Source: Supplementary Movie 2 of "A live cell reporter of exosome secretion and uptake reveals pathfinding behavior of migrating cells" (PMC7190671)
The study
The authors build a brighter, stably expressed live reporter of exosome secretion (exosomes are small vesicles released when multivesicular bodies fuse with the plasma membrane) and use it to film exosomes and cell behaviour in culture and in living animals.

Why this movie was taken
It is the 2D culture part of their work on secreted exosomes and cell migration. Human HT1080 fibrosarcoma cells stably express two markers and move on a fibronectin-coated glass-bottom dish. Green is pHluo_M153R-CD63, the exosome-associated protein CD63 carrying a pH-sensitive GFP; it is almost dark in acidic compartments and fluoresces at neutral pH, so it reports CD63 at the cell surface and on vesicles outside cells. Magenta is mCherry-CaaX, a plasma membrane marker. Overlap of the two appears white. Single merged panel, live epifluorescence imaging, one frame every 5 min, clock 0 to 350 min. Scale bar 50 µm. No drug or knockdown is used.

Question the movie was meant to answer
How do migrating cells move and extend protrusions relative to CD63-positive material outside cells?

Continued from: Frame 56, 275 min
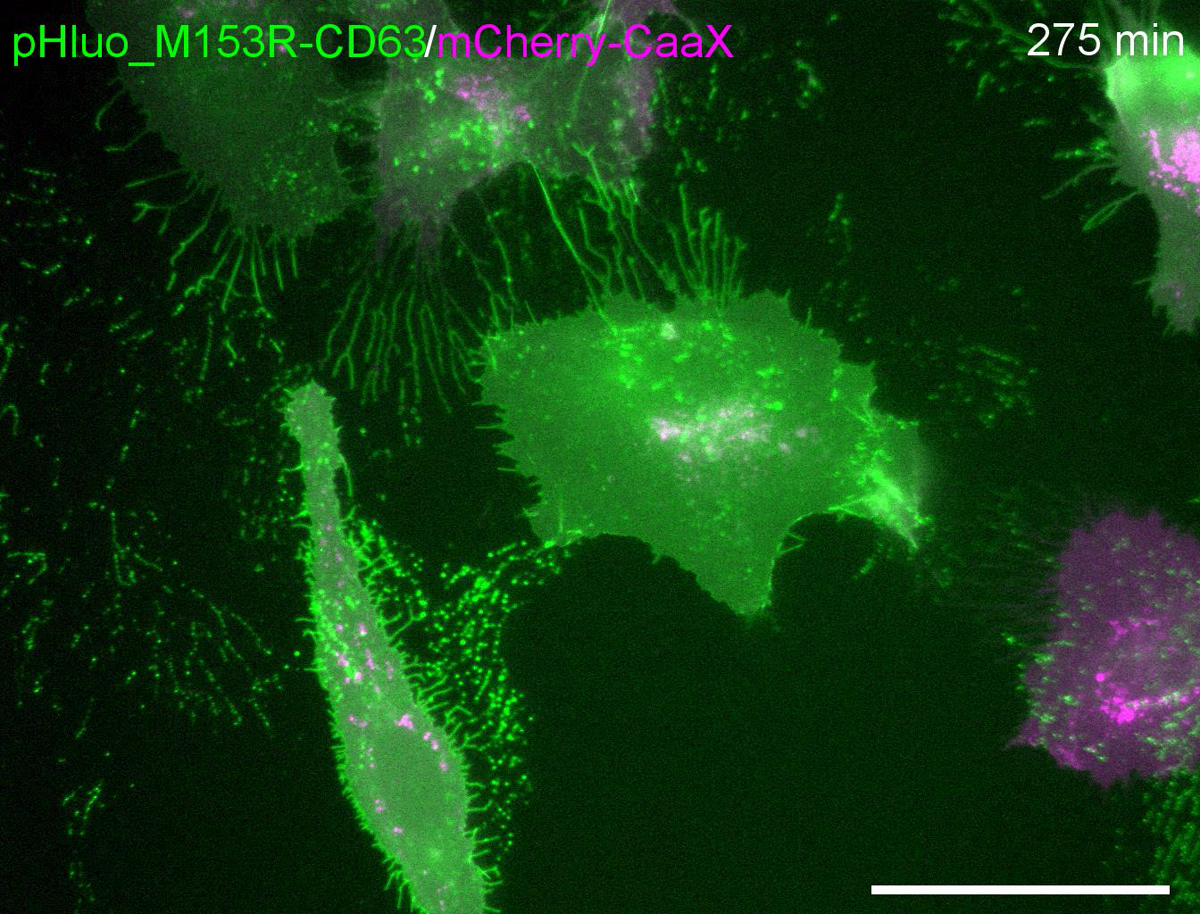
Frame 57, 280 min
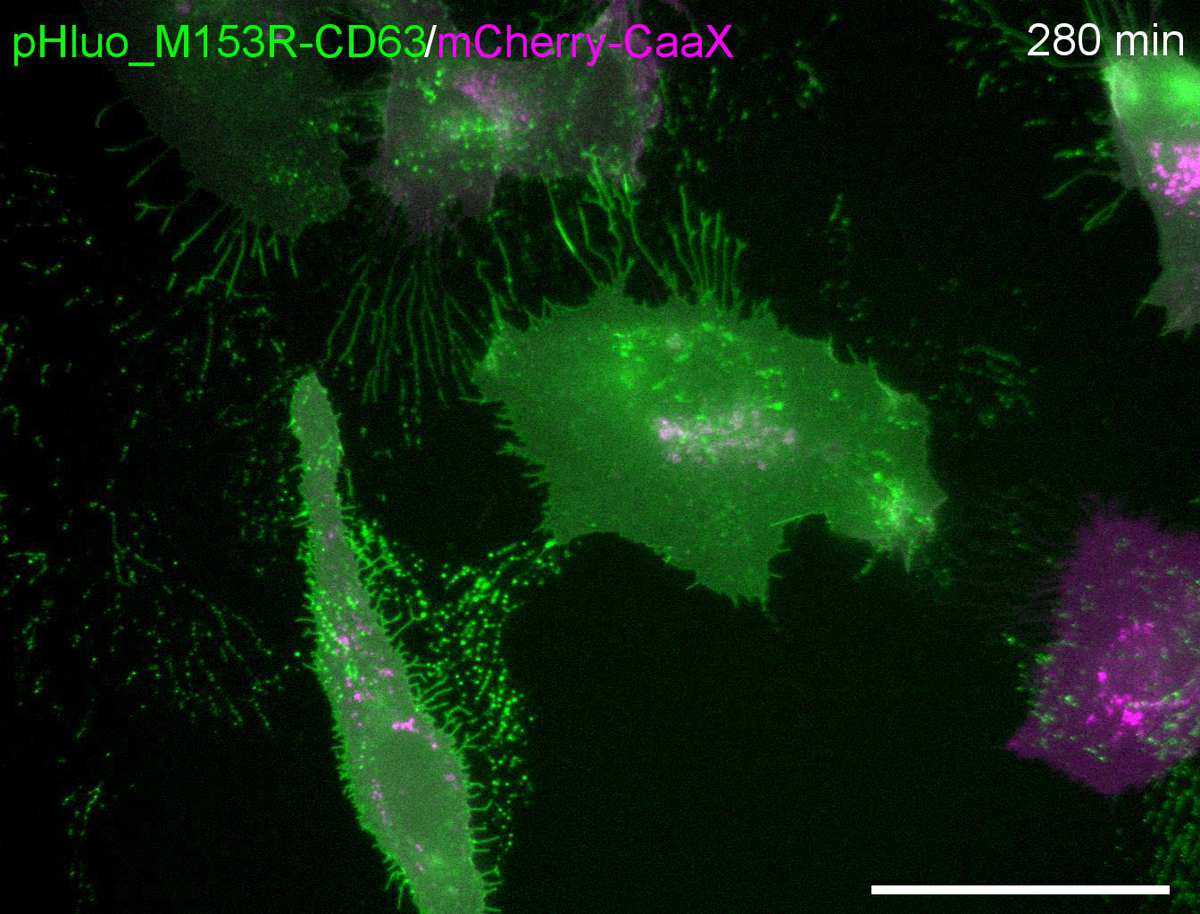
The upper CD63-rich cell turns its ruffled front corner back into spread lamella while its other edges pull in. The blurred, folded edge flattens into a thin sheet that advances about 4-5 µm and smooths the indentation beside it. CD63-bright material remains inside the new margin, so the earlier brightness was largely concentrated or folded membrane rather than a release event, although some of it is the beaded streak now under the cell. The lower lobe, at the end of the faint trail left by the central cell's process, instead draws back about 3 µm and leaves short retraction fibres, so that trail did not hold it.

At the rear, the long straight fibre running to the dim cell lets go or slackens near that cell: its visible length shortens, and it bows and brightens in the middle, as expected when a stretched membrane tube recoils. The rear margin pushes a roughly 3 µm peak to meet it, while a neighbouring stretch withdraws. The comb stays in place. The membrane remnant fades and blurs in both markers, so focus probably explains that; overall signal also falls.

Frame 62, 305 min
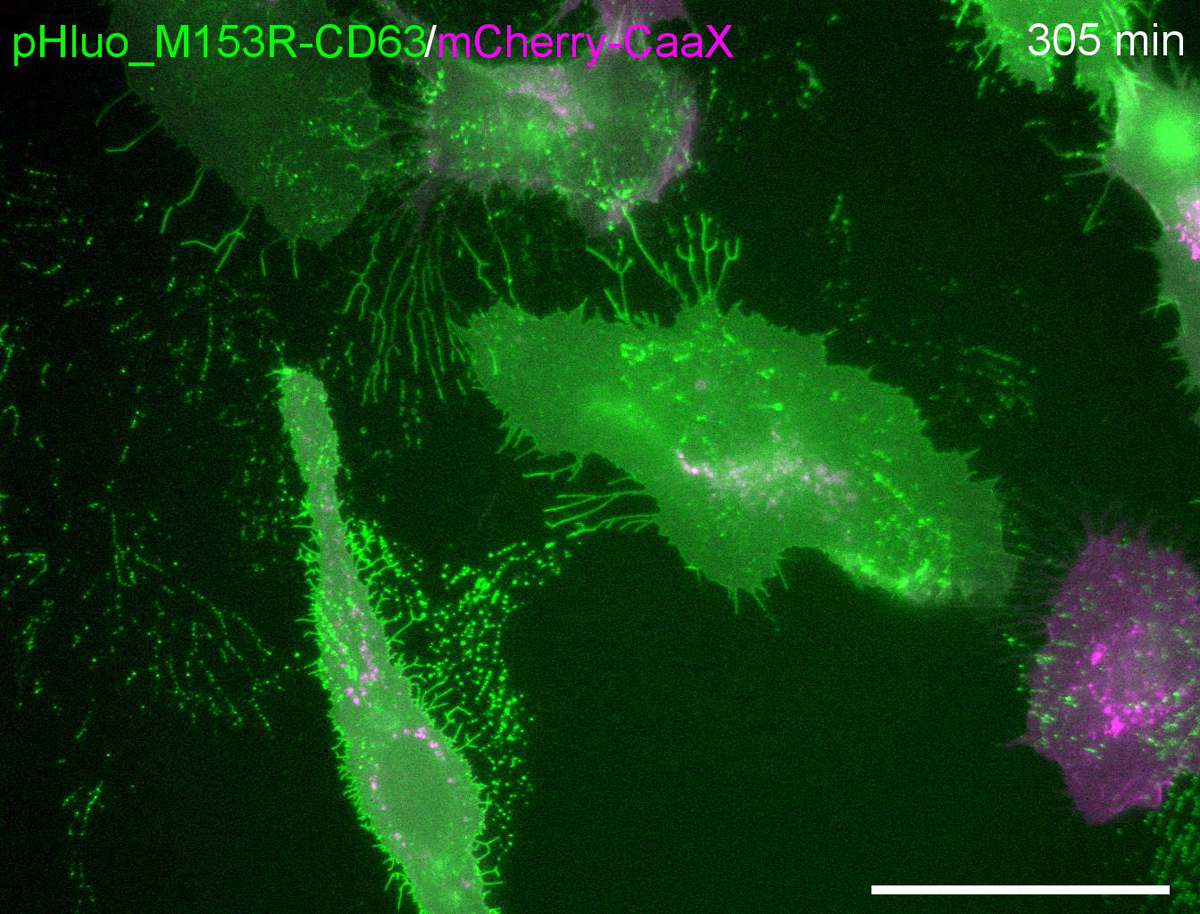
The upper CD63-rich cell renews whole-cell migration toward the rightmost cell and alters the membrane it took from the central cell. The remnant rounds up by 290 min, still trailing a thin mCherry-CaaX thread to the rear margin until 300 min. By 305 min its pHluorin-CD63 excess over the surrounding cell has vanished (about 1.4 to 1.0 times) while mCherry-CaaX stays about 2.6 times brighter than its surroundings. This fits internalisation followed by acidification, which quenches pHluorin but spares mCherry, although loss of CD63 itself is possible.

The front advances about 12 µm, ruffling repeatedly before flattening into broad lamella by 305 min, over sparsely marked ground and up to faint mCherry-CaaX-positive fibres probably left by its neighbour. Endolysosomes spread forward by about 8 µm. From about 290 min its lower rear corner withdraws roughly 18 µm from the older punctate deposit, leaving long CD63-positive fibres, so contact with marked ground did not hold that edge.

On the opposite flank, nearly parallel fibres converge at their bases into shared stalks while several outer tips stay anchored. Their membrane tubes probably slide together and coalesce under tension. The far-left cell advances about 7 µm as the dim cell shifts away. Background rises too, so brighter pHluorin is not evidence of secretion.

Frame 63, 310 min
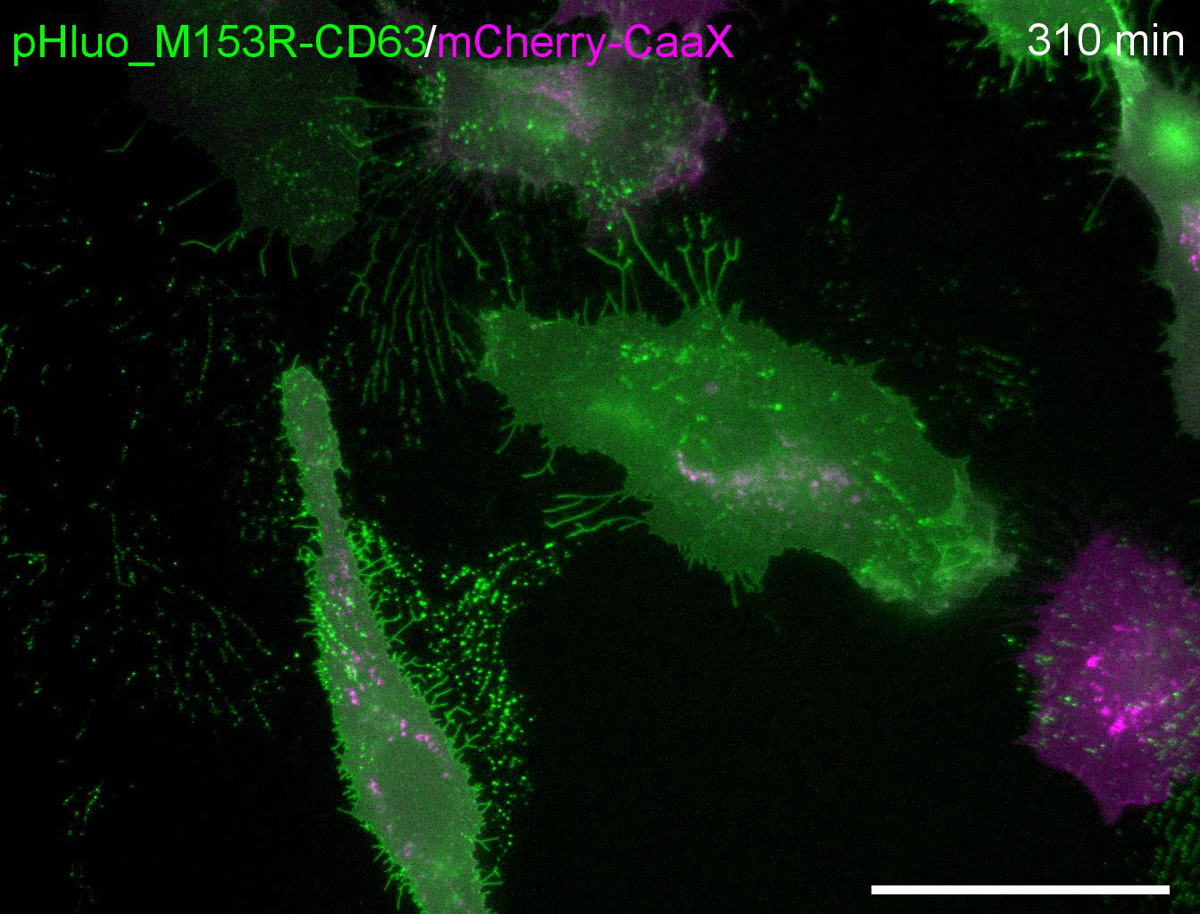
The upper CD63-rich cell fails to hold the broad lamella it had just spread. The upper part of its front folds back by up to about 5 µm into bright, overlapping CD63-positive ruffles, while the lower corner advances about 2-3 µm. Adhesions under the new sheet were probably immature; contact with the rightmost cell's fine fibres may also have triggered the collapse. Even as overall signal falls, the ruffles stay bright, as expected of stacked membrane rather than secretion.

Its rear behaves unevenly: the far corner withdraws about 3 µm, but the margin beside it refills about 4-5 µm over the bases of its own retraction fibres, whose outer tips stay fixed. A cell can thus re-cover membrane it has just left. On the opposite flank, the forked fibres' tips also hold, but gaps appear below two of them, probably early fragmentation.

The far-left cell gives back about 5 µm of its recent advance, exposing fibres, while the dim cell ruffles outward on its far side.

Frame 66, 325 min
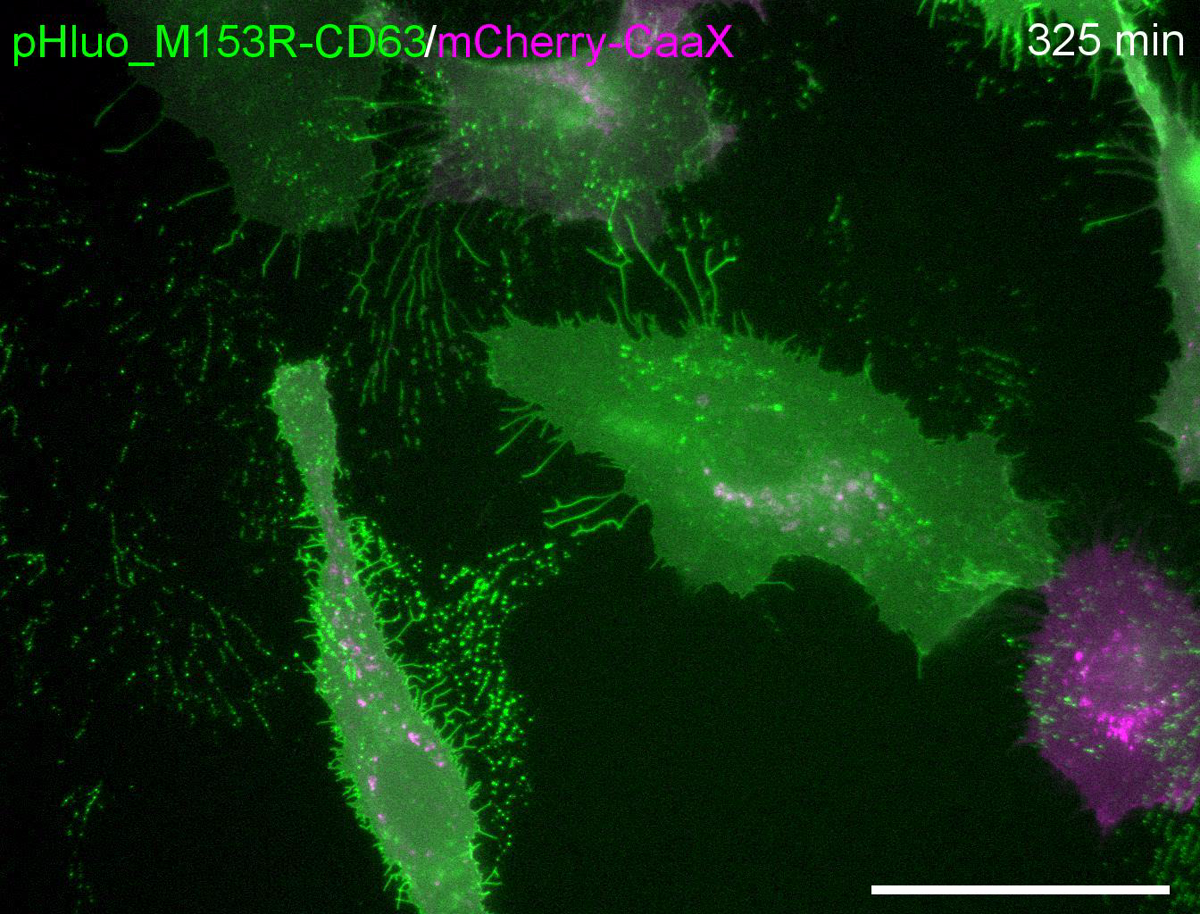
The upper CD63-rich cell recovers from its front collapse and reaches the rightmost cell. Its ruffled front surges forward as a blurred, doubled sheet by 315 min and flattens into lamella by 320 min. The front advances about 6-7 µm, across the neighbour's fine fibres, to its edge. Those fibres therefore do not block protrusion, which weakens my suggestion that they triggered the collapse. Endolysosomes follow by roughly 5 µm.

Along its upper flank, thin spikes, probably filopodia, appear at 315 min and lamella fills between them by 320 min. One lobe then slips back about 3-4 µm while the next advances to the edge of a CD63-positive punctate patch. The lower corner gains about 7 µm over nearly bare ground, so marked footholds remain optional.

As the upper-right cell shifts, one of its retraction fibres swings around a fixed outer tip, showing that tip is anchored while the cell end slides. The elongated cell's end widens as its neck thins, and the far-left cell withdraws its lower tip about 4 µm, exposing fibres. Background rises too, so brighter pHluorin does not show secretion.

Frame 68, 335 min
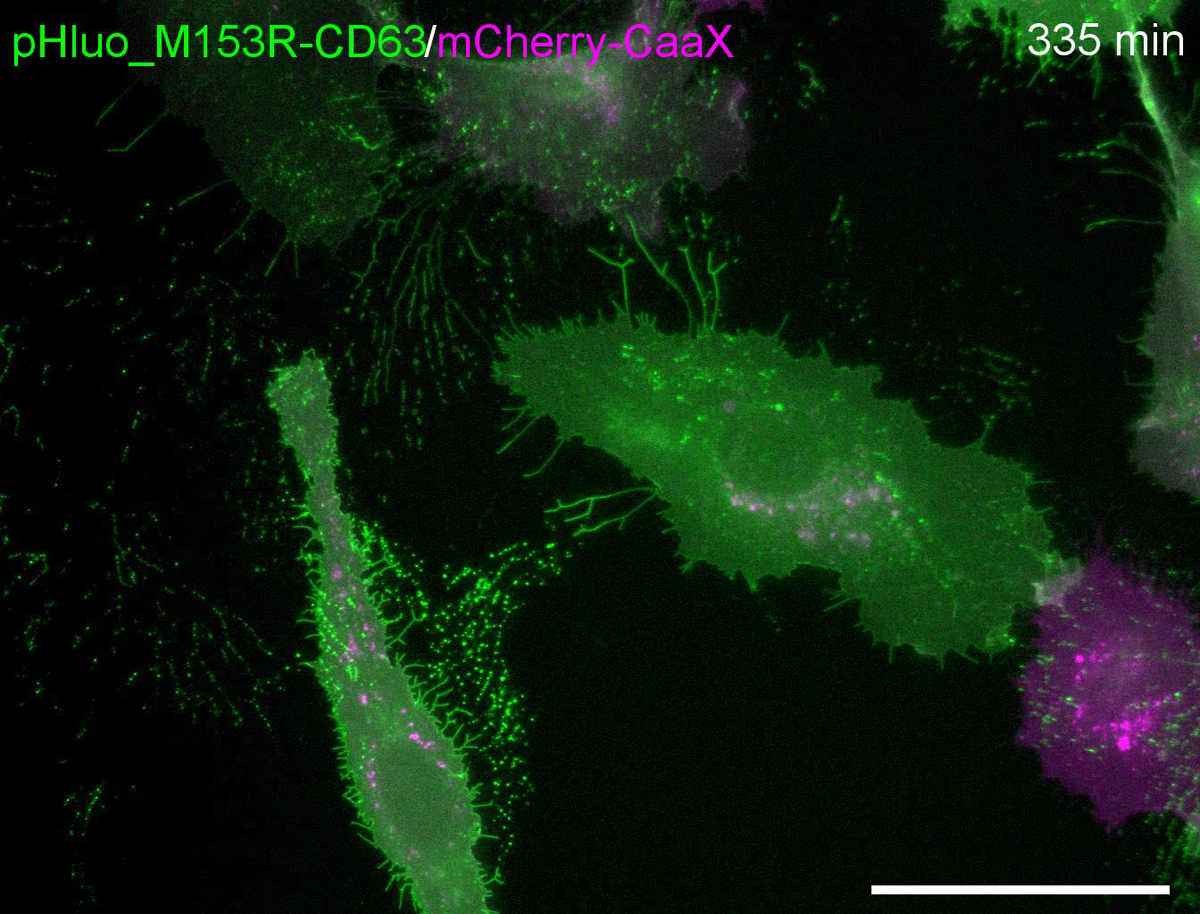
The upper CD63-rich cell keeps pressing against the rightmost cell without clearly crossing it, so its forward movement turns partly sideways. The lower-front ridge flattens by 335 min, and the narrow corner becomes a broad lamella over nearly bare ground. A patch rich in both markers appears at the contact by 330 min and persists despite overall dimming, as expected of crumpled or overlapping membranes; this is not evidence of exosome transfer. The lower rear withdraws about 5 µm, lengthening its fibres, and endolysosomes follow by roughly 4 µm.

Its upper flank pulls back about 4 µm at 330 min, leaving a fringe of spikes, then refills by 335 min. The spikes at 315 min that I called filopodia may likewise have been retraction fibres. One corner keeps a thin CD63-positive link to the punctate patch while the margin beside it hollows, suggesting local anchorage.

The dim cell expands its outer lamella about 5 µm over unmarked ground while withdrawing beside the far-left cell. The upper-right cell also spreads a ruffling lobe.

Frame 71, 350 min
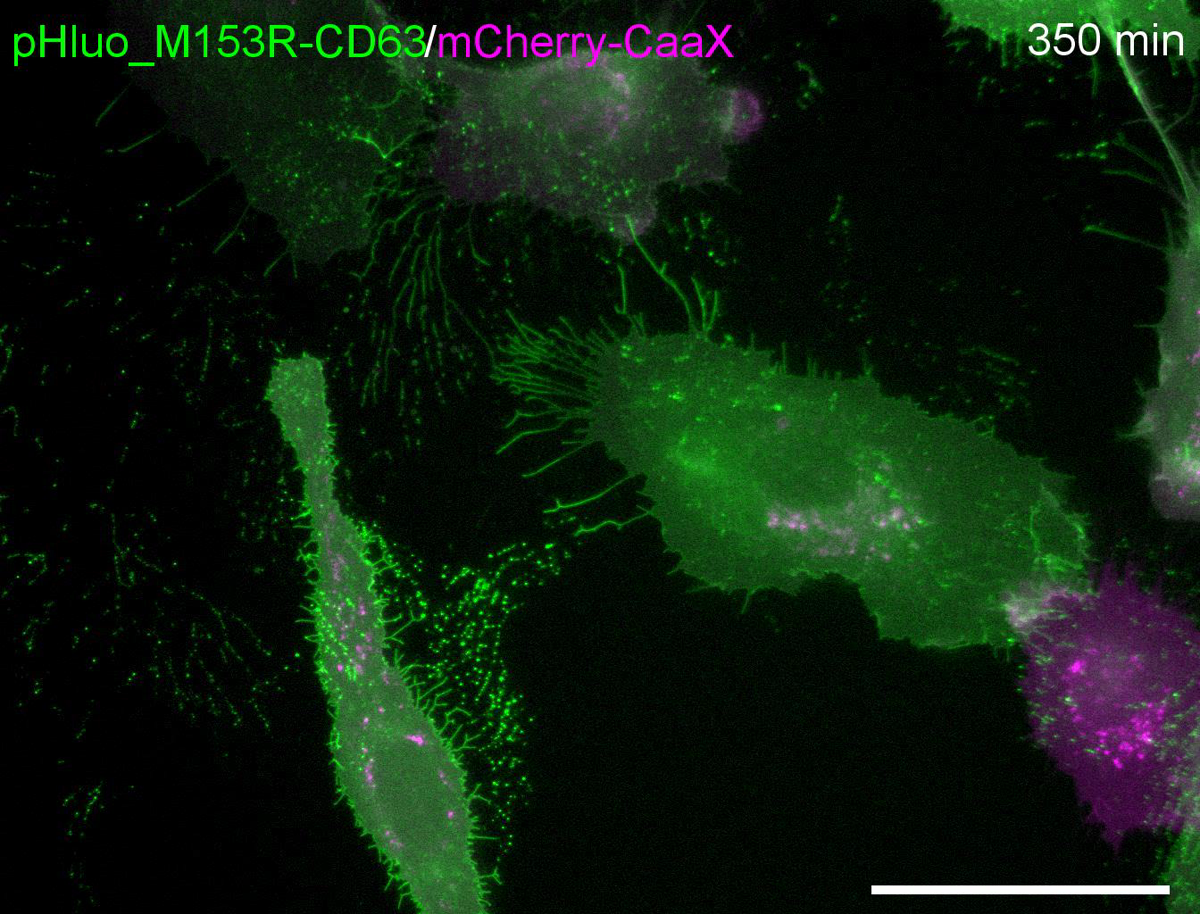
The upper CD63-rich cell ends the movie with another rear release. Its narrow rear withdraws about 16 µm, mostly between 340 and 345 min, while a dense comb of CD63-positive fibres stays anchored on its former footprint. Contraction probably peels the rear off in one burst, drawing surface membrane from many adhesion sites. Endolysosomes shift forward by about 4-7 µm.

Its front advances about 6 µm beside the rightmost cell, then ruffles again by 350 min. The neighbour's facing margin recedes about 4 µm, so contact may displace it. Lamella fills the hollow near the punctate patch, reaching marked ground, whereas the lower corner holds over nearly bare ground.

The forked fibres on its upper flank break distally: two shorten about 5 µm by 345 min, leaving puncta nearby, and another loses its fork by 350 min. This supports the fragmentation I suspected earlier. On that flank, few of the puncta present at the start can still be found on the ground it crossed, while uncrossed puncta beside its path persist. Passage therefore replaces much of an old track with the passing cell's own fibres and fragments.

Overall, CD63-marked ground may assist protrusion but is not required, and many deposits come from retraction fibres rather than demonstrably from exosomes.

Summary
HT1080 cells migrate by spreading lamellae, anchoring them, moving the cell body forward and releasing the rear. Rear release leaves CD63-bearing membrane on fibronectin as retraction fibres. The far-left cell shows this at 60-80 min, when its rear snaps back and leaves a branched fan. Between about 125 and 155 min most of that fan breaks into rows of puncta. The central cell retracts its forked end from 20 min, and its last anchored process recoils by 195 min.

The upper CD63-rich cell travels furthest, with its endolysosomes moving roughly 100 µm. It crosses the central cell's process, advances along it by 175 min, passes its tip by 205 min, and then moves over an older beaded CD63 streak to meet the rightmost cell at about 315-320 min. Its front alternates between ruffling and spreading, and its rear releases in bursts, notably at 240-245 and 340-345 min. Deposits on uncrossed ground stay fixed throughout. Many also stay put under the crossing cell, but most puncta on the first ground it crossed and vacated do not reappear. Signal and background fluctuated together, so brightness does not measure secretion.

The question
The movie answers this partly. CD63-positive material persists on uncrossed ground, and cells both leave and reuse it. The upper cell's net path covers the beaded streak toward the rightmost cell (205, 280 and 350 min), and at 235 min its front lobes lie on a punctate patch, the trail of the central cell's process and that streak. This fits following or local footholds; in other work, exosome-borne fibronectin promotes adhesion assembly (PMC4435734). However, lamellae also spread over nearly bare ground (120, 250, 325-335 min), and the rightmost cell leaves marked ground (105-175 min). Marked ground is therefore not required and does not hold every edge. Passage also alters the track, replacing old puncta with new fibres. With few cells, no perturbation and visible retraction fibres, exosomes cannot be identified as the guide.

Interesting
First, retraction fibres become punctate trails (far-left fan, 120 versus 205 min). Some apparent exosome trails may be fragmented plasma membrane. I am confident of the conversion but not its mechanism. Faster imaging with correlative electron microscopy, plus Rab27a knockdown, could separate the sources.

Second, the upper cell drags the central cell's tail until it breaks around 265-270 min, and keeps a remnant carrying both markers. By 305 min the remnant's CD63-pHluorin excess is gone while its mCherry-CaaX persists to 350 min. This fits uptake and acidification of a neighbour's membrane, and is probable rather than proven, from one example. Differently labelled donor and recipient cells, confocal sections and neutralising endosomes would test it.

Third, a crossing cell seems to clear old deposits: of the original puncta sites re-exposed behind the upper cell, only about one in six still match at 330-350 min, no better than chance, while uncrossed puncta nearby persist. They could be internalised, dragged away or merged into its fibres; the dim cell also covered some of these sites. An acid-stable tag on CD63 would show whether they enter the cell.

